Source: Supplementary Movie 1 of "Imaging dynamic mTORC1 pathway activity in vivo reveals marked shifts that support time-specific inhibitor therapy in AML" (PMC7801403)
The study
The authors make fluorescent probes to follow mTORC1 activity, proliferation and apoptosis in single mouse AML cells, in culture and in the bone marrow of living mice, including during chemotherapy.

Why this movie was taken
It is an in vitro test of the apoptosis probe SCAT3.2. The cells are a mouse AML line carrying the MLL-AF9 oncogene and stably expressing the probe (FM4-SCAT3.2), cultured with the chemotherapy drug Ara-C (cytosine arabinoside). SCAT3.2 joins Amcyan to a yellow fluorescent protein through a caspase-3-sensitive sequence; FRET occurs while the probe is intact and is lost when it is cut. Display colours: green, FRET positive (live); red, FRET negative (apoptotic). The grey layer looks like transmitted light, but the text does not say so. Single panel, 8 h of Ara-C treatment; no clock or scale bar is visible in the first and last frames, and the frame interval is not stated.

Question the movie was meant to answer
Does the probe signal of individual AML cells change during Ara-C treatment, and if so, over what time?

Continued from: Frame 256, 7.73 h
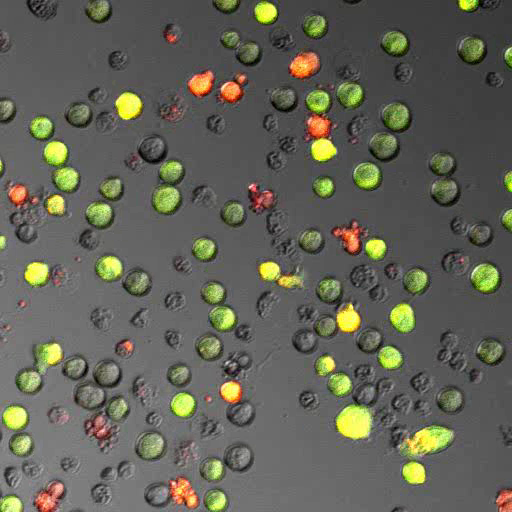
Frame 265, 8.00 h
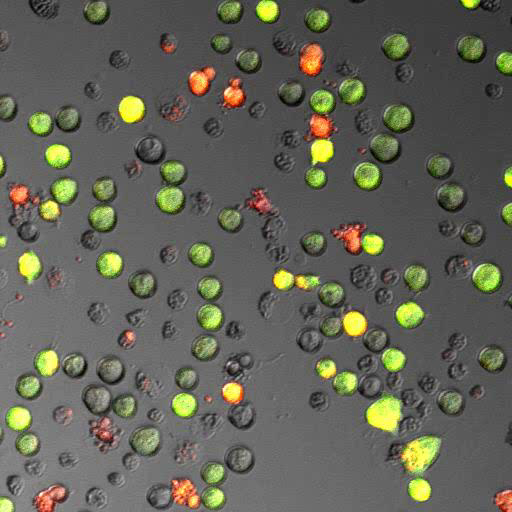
I see no clear new caspase-3 switch. The thirteenth blast draws from a lobed mass into two joined FRET-negative lobes by 7.88 h. A neighbouring dying blast smooths into a core with a small lobe, while another keeps blebs at one end. Actomyosin is probably still squeezing them.

Living blasts polarize again. The very bright lower blast, round through 7.82 h, is angular with a broad front by 7.88 h, and its neighbour shortens into a wedge with granular material against its rear, apparently debris of dead cells; neither loses FRET. The motile blast draws in its extension. Each change appears in one step of about 9 minutes, so faster shape changes are unresolved.

Over 8 h, individual blasts lost FRET abruptly and asynchronously, usually before blebbing. The first four to switch all lost membrane integrity 4–5.5 hours later; the fifth, just over 4 hours after its switch, is still intact. Four clear switches came before about 3.2 h and nine after 3.6 h, besides two probable ones at the image borders near 3.24 and 7.15 h. That fits delayed Ara-C toxicity, but many blasts remain FRET-positive, and without untreated cells the cause stays unproven.

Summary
These MLL-AF9 blasts carry a caspase-3 sensor that loses FRET when its linker is cut. Over 8 h, individual cells switched abruptly while most neighbours kept FRET, as expected if each cell crosses its own death threshold. Four clear switches came by about 1.8 h and nine more from about 3.6 to 7.5 h; two cells cut by the image border probably also switched, near 3.24 and 7.15 h. Most cells were caught once with an intermediate signal, fitting progressive probe cleavage.

Dying cells usually stayed round at first, then blebbed about one to three imaging steps (9–26 minutes) later, probably as actomyosin squeezed the cortex. Some shed apoptotic bodies; others gathered into compact cores. The first four blasts to switch all ended the same way: the core smoothed, swelled, lost probe and became a pale ghost (4.24, 5.85, 6.27 and 6.73 h), about 4.2, 5.2, 5.5 and 4.9 h after switching, which fits secondary necrosis. Cells already FRET-negative at the start did so near 1.64, 2.0 and 4.55 h. Meanwhile, many blasts stayed FRET-positive at 8 h, and several crawled and changed shape, so shape change alone did not signal death.

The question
Yes: individual blasts change from FRET-positive to FRET-negative, each within about one to three imaging steps (roughly 9–26 minutes), at scattered times across 8 h, and the change lasts. The clearest examples are at 1.70–1.79 h, 3.58–3.82 h, 4.39–4.55 h and 7.24–7.45 h, each followed by blebbing that supports apoptosis. The movie holds only 56 distinct images, one about every 9 minutes, so nothing faster is resolved. It answers the probe question clearly for single cells. It answers only partly for Ara-C: more switches occur later, but there is no untreated control, cells drift through the field, and some were already FRET-negative at 0.00 h. Very bright mixed-signal cells cannot be scored from one frame.

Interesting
1. Some FRET-negative cells persist. A dim one stayed FRET-negative without sustained blebbing for over 7 h before breaking up by 7.73 h; another, touching a large dim blast, is compact from soon after the start to 8.00 h with an unchanged signal ratio, equal to that of a fully switched bright blast. Weak caspase or ROCK1 activity, or sublethal cleavage, could explain this; limited mitochondrial permeabilization can give caspase activity without death in other cells (PMC4352766). Confidence in persistence: high; in cause: low. Test with a ROCK1-cleavage assay, annexin V and single-cell regrowth.

2. Lysis follows caspase-3 by a fairly regular 4–5.5 h in all four blasts that switched early enough to be followed. Caspase-3 can cleave gasdermin E (DFNA5) to drive secondary necrosis (PMC5216131), but in other models its loss does not change the kinetics (PMC12697764); slow ATP loss is an alternative. Confidence in the sequence: high; in the regularity: moderate, from four cells; in mechanism: low. Test with gasdermin E knockout, ATP sensors and live propidium iodide imaging.

3. A few very bright, large blasts spread and migrate, some with granular mixed signal (4.24, 5.85, 8.00 h), and one lies against dead-cell debris at 7.73–8.00 h. They may be more differentiated, macrophage-like cells, perhaps taking up debris, though uptake was not seen. Confidence: moderate for motility, low for identity. Test with CD11b and F4/80 staining and pH-sensitive labelled corpses.

